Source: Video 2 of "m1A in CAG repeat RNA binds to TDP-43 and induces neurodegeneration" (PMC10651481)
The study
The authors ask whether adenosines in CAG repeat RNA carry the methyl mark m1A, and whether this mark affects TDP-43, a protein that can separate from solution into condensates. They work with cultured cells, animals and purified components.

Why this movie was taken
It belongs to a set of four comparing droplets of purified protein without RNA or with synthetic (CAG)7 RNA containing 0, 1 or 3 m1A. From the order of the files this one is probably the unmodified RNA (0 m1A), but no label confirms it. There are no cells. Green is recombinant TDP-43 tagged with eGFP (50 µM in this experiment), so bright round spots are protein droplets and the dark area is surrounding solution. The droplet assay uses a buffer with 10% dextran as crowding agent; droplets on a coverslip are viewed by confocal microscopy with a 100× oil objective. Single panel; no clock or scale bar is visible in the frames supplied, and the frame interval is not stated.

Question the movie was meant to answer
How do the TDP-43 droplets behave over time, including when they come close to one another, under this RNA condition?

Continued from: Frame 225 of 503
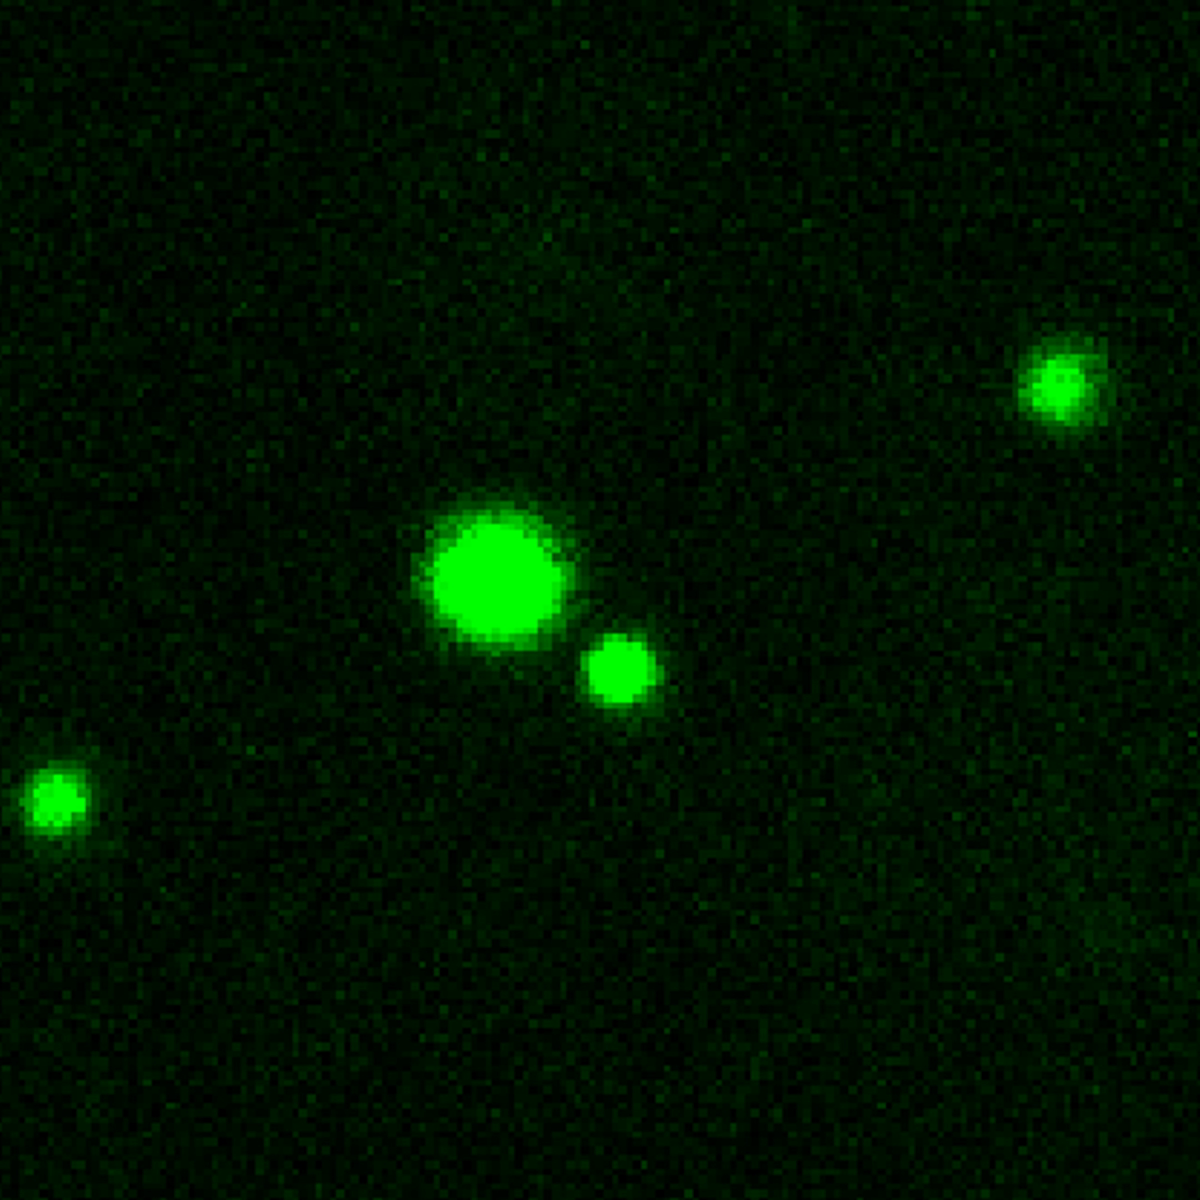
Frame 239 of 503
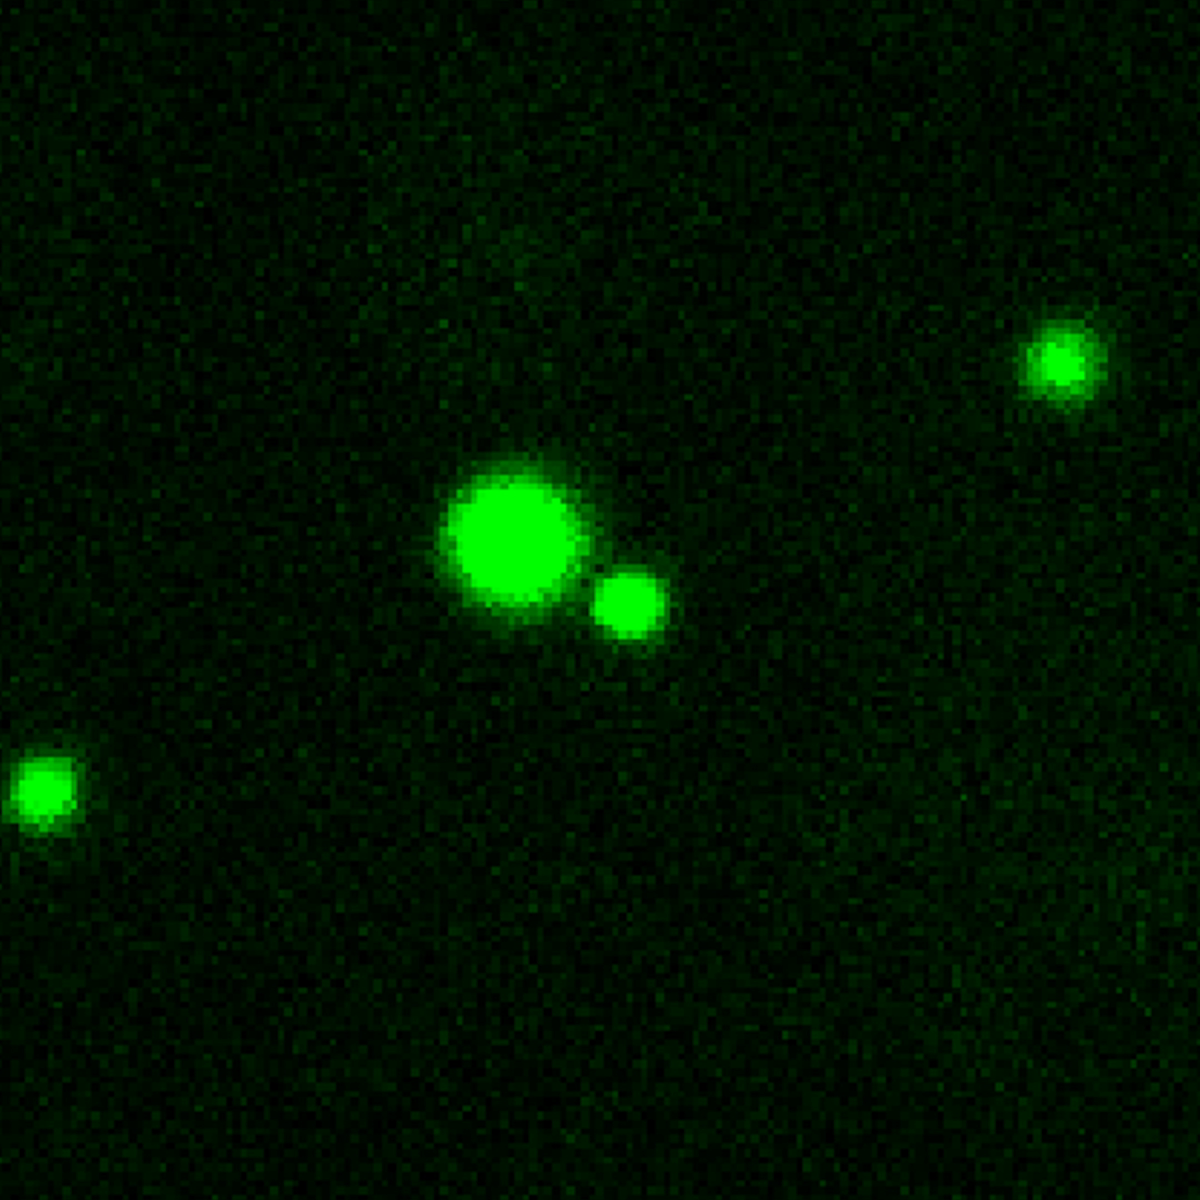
The small TDP-43 droplet has swung in toward its large neighbour, roughly halving the gap between their bright cores, but they still have not fused. Their centre-to-centre distance fell by about a seventh and the line joining them turned by about seven degrees. The small droplet travelled about half as far again as the large one, consistent with a smaller sphere taking larger Brownian steps; local flow could add to this.

Both moved at least about twice as far as the outer droplets, and the one near the field edge shifted sideways in the opposite sense to the pair, so uniform stage drift cannot account for the motion.

The approach renews the possibility of depletion attraction at short range, but chance encounter explains it equally well. A dim gap remains, its faint signal probably overlapping blur, and both droplets stay round without a neck or flattened face. A buffer film or height offset may still separate them, so the lack of fusion does not yet distinguish liquid from gel.

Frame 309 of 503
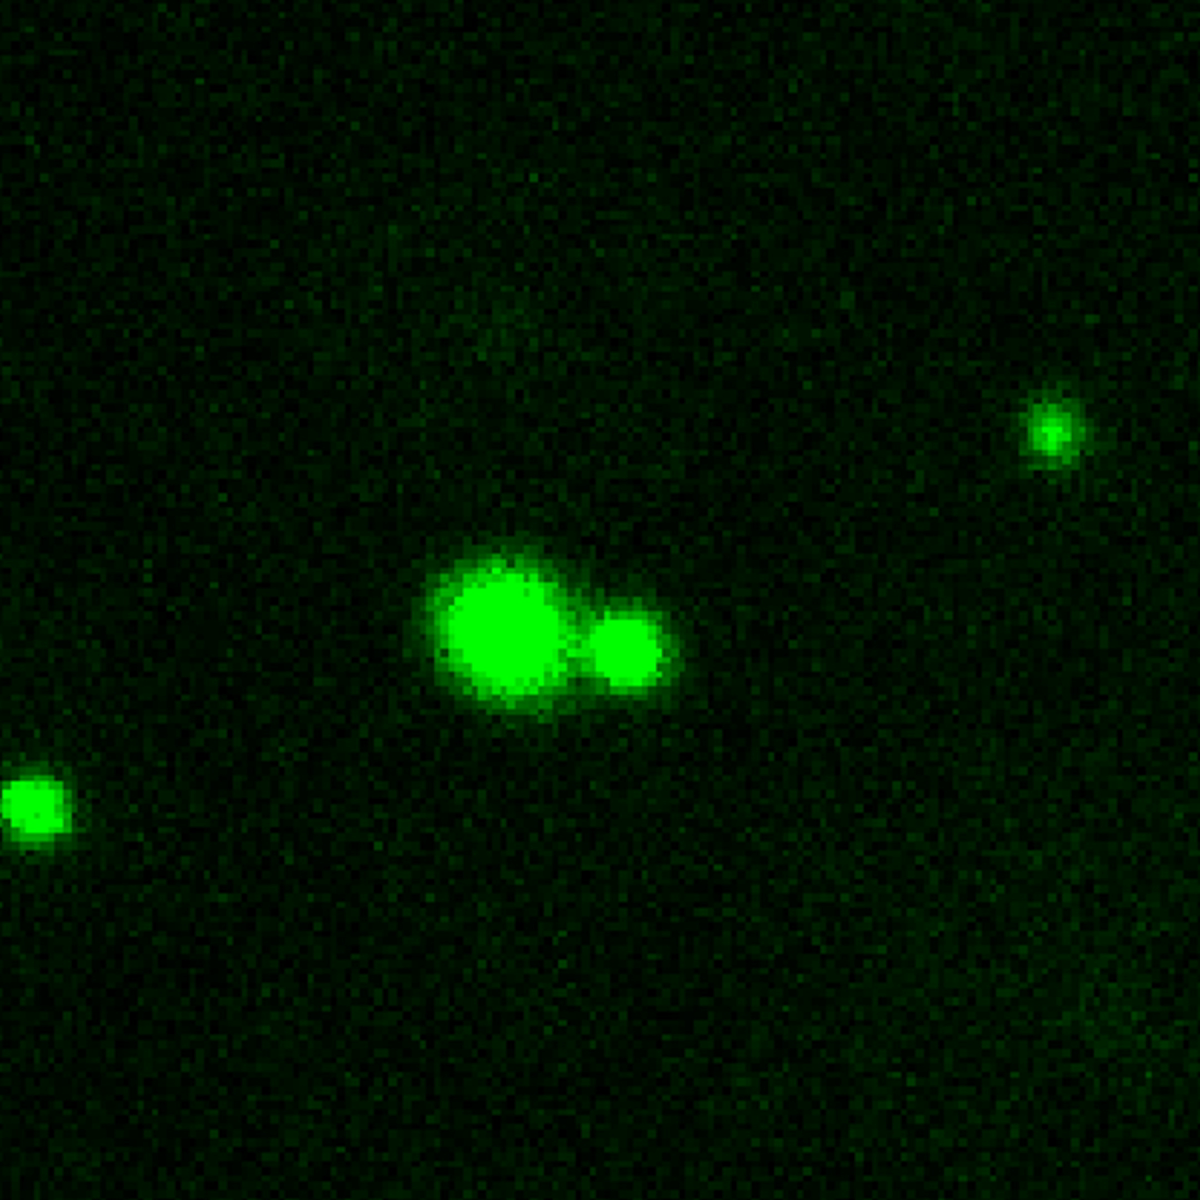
The small TDP-43 droplet has come as close to its large neighbour as at any point so far, and the pair may now be touching, though the two have not merged. It first moved away, came in, moved out again, then closed by roughly a sixth and stayed near that spacing while all the droplets drifted together. Meanwhile the line joining the pair turned by about 20 degrees in one direction. The in-and-out steps fit Brownian motion; the sustained turn could also reflect local flow.

Intermediate signal now spans the narrow gap, stronger than before. It could be a thin protein bridge, the first step of liquid fusion, or overlapping blur, since both droplets' edges look softer. The pair has been this close before without joining, and depletion attraction or shared flow could hold it here. Neither droplet clearly flattens and no neck widens, so slow fusion, gel-like sticking and a remaining buffer film all stay possible.

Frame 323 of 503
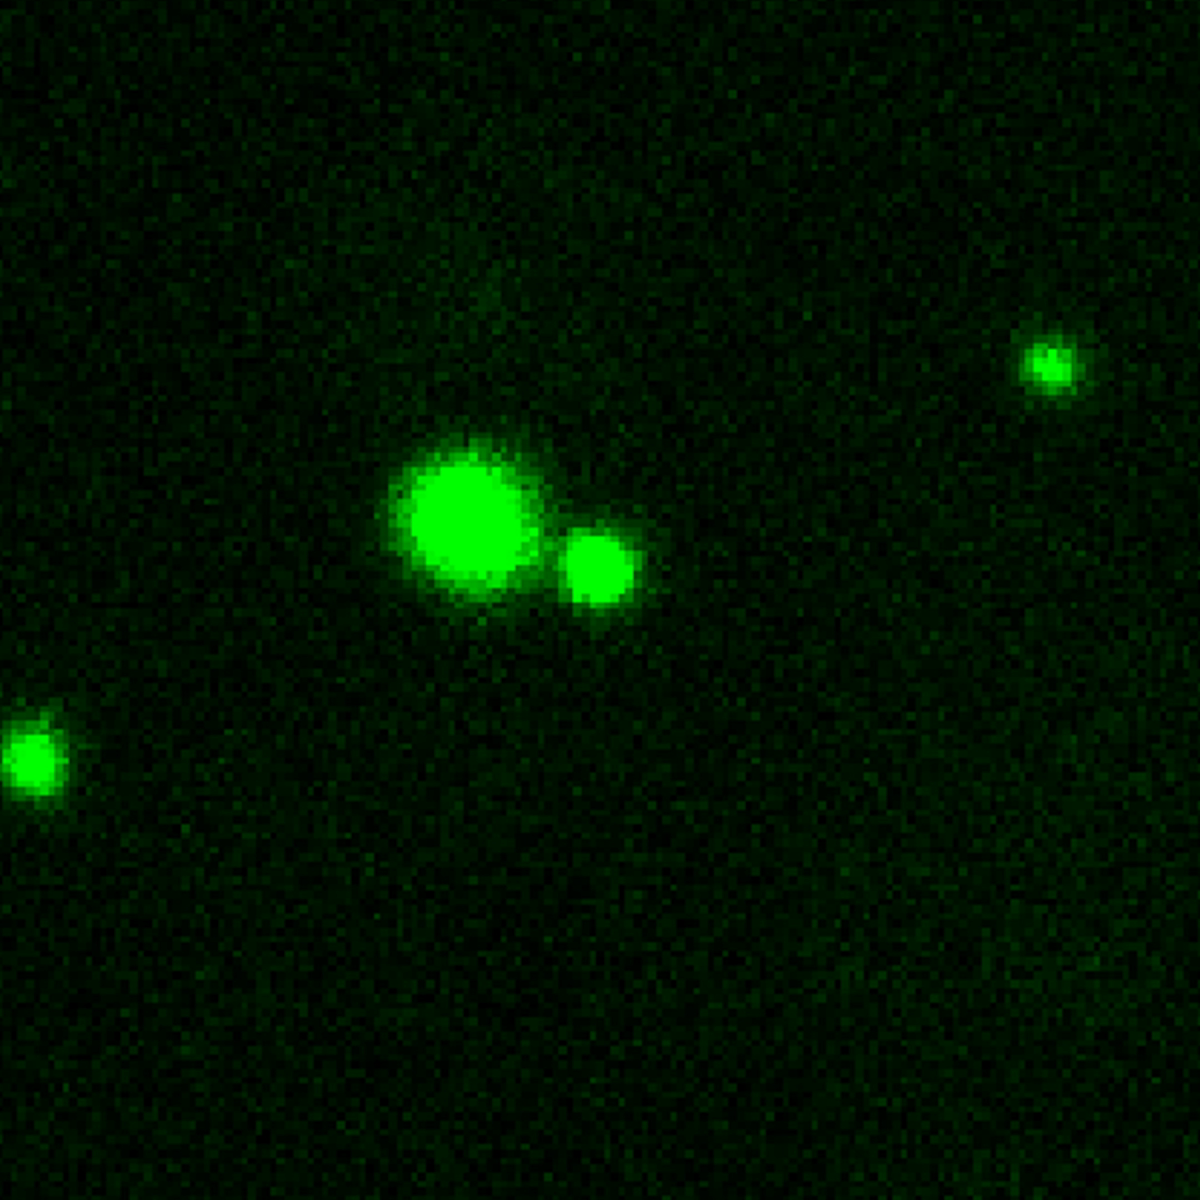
The two TDP-43 droplets have moved apart again without fusing, so the possible contact in the last note did not develop into a merger. Their centre-to-centre distance grew by roughly an eighth, the line joining them turned by about 11 degrees, and the signal in the gap weakened. Surface tension should normally widen a liquid neck once it forms, so this retreat favours overlapping blur over a protein bridge, although a brief, weak surface contact remains possible. Firm sticking at that approach is now unlikely.

The large droplet did most of the separating. The small one travelled about three-quarters as far in a similar direction, and the outer two only about 40–55% as far. Brownian motion alone should favour the smaller spheres, so uneven flow probably contributed; near the coverslip, a larger droplet could reach into faster fluid. Both near droplets remain round, with no drawn-out tips, and without proven contact their liquid or gel state is still untested.

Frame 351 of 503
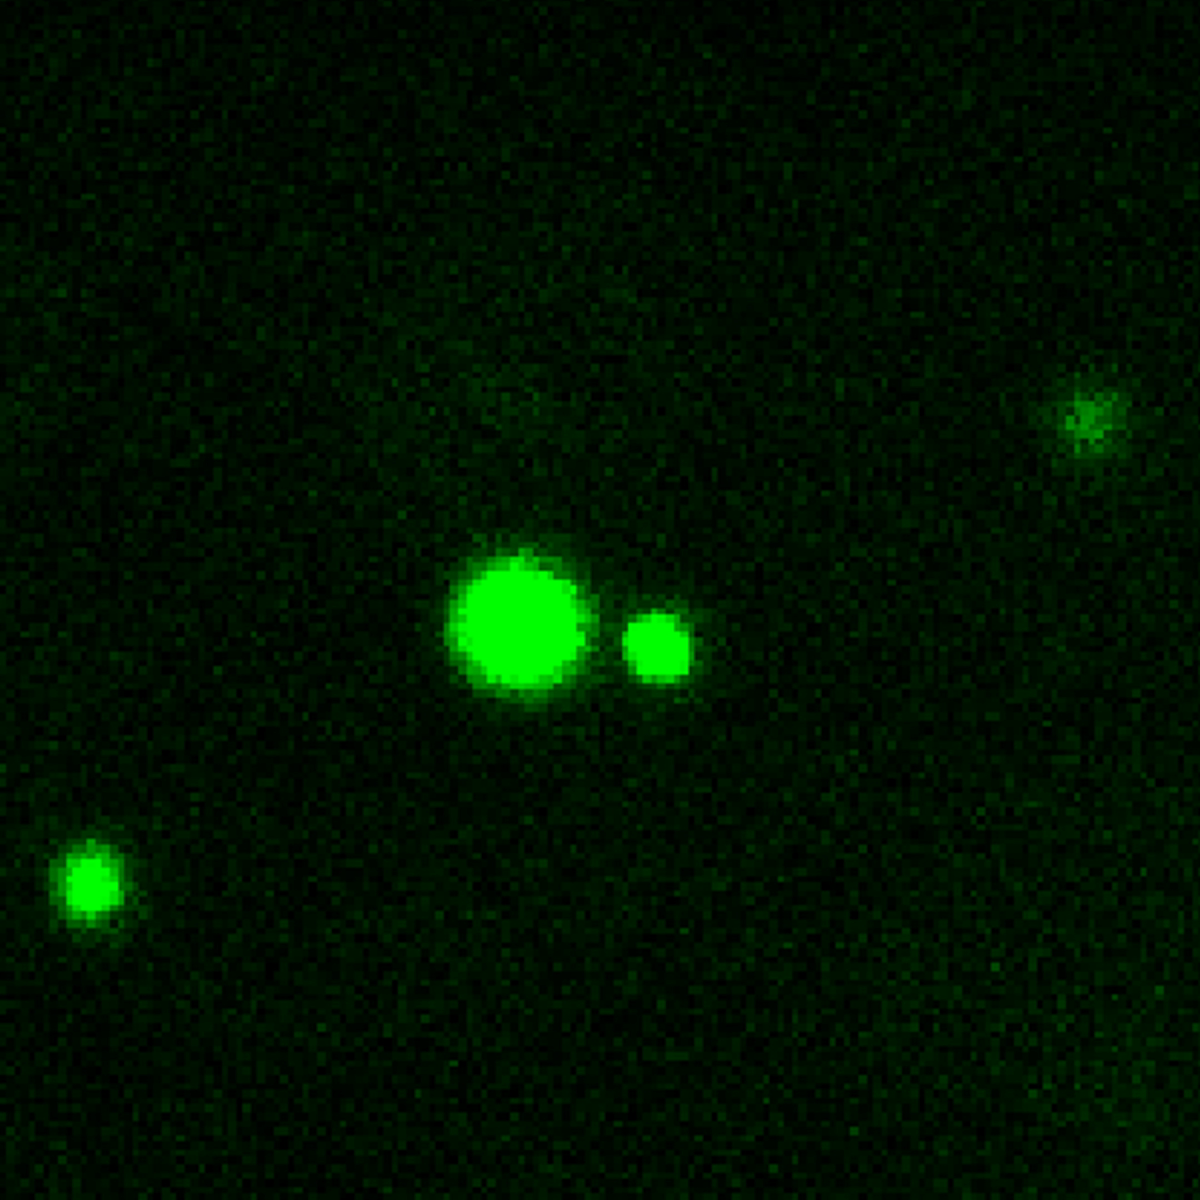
The two TDP-43 droplets remain separate, and the small one has turned about 10 degrees around its large neighbour while their centre-to-centre distance is almost unchanged. The gap between them is now darker because both edges are sharper, so the earlier intermediate signal there was most likely overlapping blur rather than a protein bridge.

Shared drift carried all four droplets in roughly the same direction but by different amounts. The small droplet near the field edge travelled farthest, the large one slightly less, its small neighbour less again, and the opposite distant droplet only about half as far. This weakens my last suggestion that the large droplet moved more because its size reached into faster fluid; flow varying with height, position and time, plus Brownian steps, fits better.

The distant droplet's dimming and broadening probably reflect defocus, not dissolution. Weak depletion attraction remains possible, but with no neck or flattening and no proven contact, liquid or gel is untested.

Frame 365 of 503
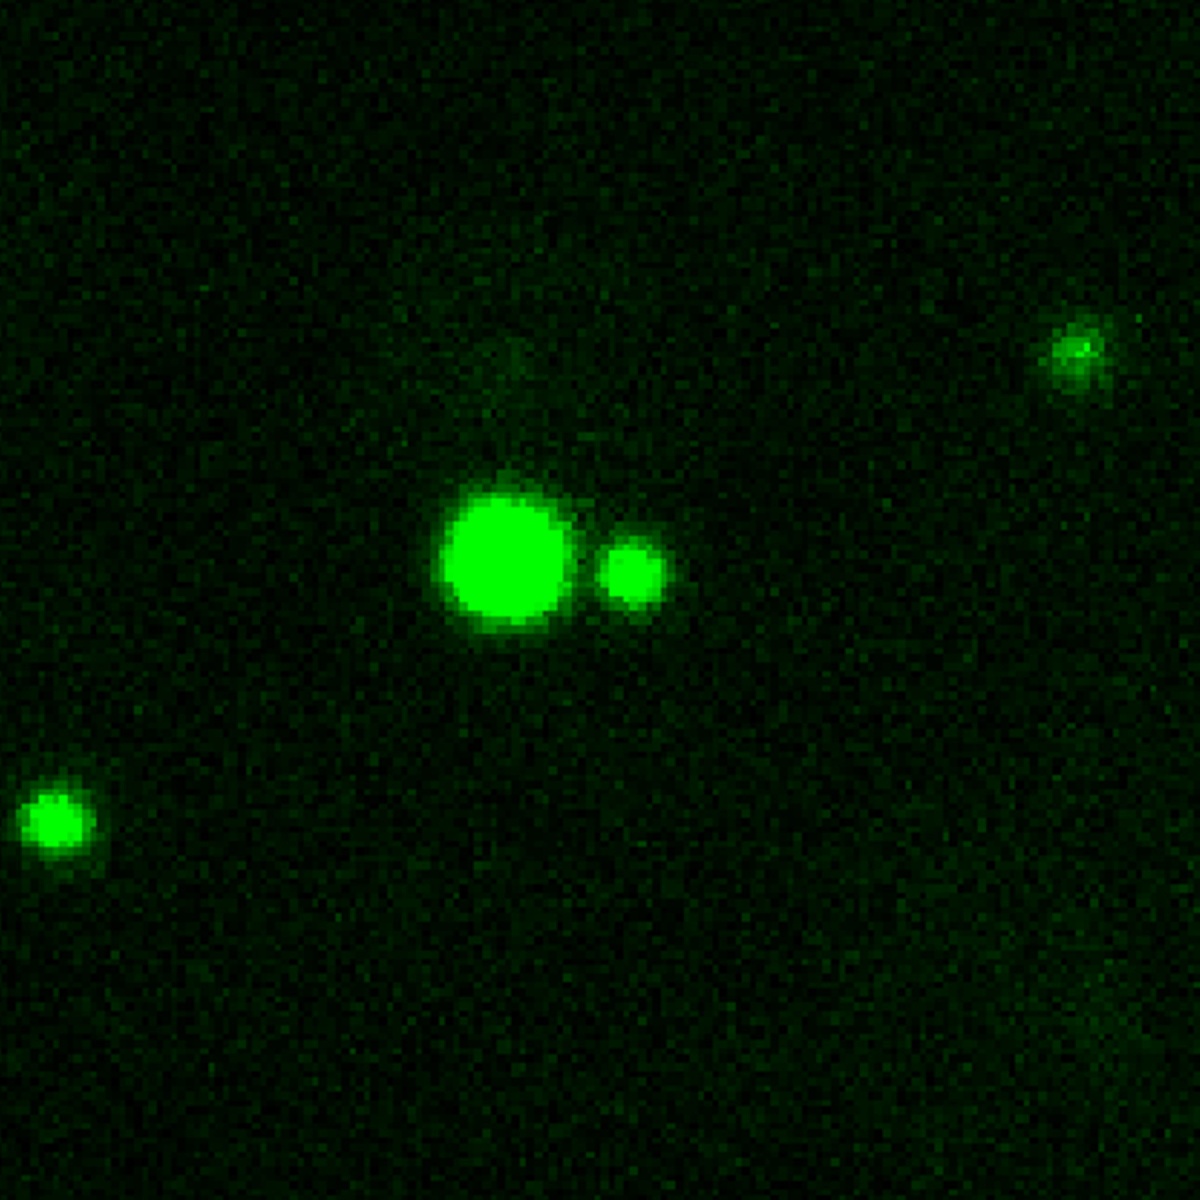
The small TDP-43 droplet has wandered back toward its large neighbour, but the two still have not fused. Their centre-to-centre distance fell by a little under a tenth, while the line joining them turned by only about three degrees. The small droplet made the approach, travelling slightly farther than the large one and also inward. Such a step fits Brownian motion, and it is too small to require depletion attraction.

Unlike in most earlier intervals, all four droplets drifted by nearly the same amount, so bulk flow or stage drift dominates here. The small droplet near the field edge also slid sideways, away from the pair, which shows that independent motion continues.

Faint signal has returned to the narrow gap as both near droplets' edges softened, so overlapping blur explains it better than a protein bridge. The large droplet's narrower core likewise probably reflects focus, not dissolution. With no neck or flattened face, contact is unproven and liquid or gel remains untested.

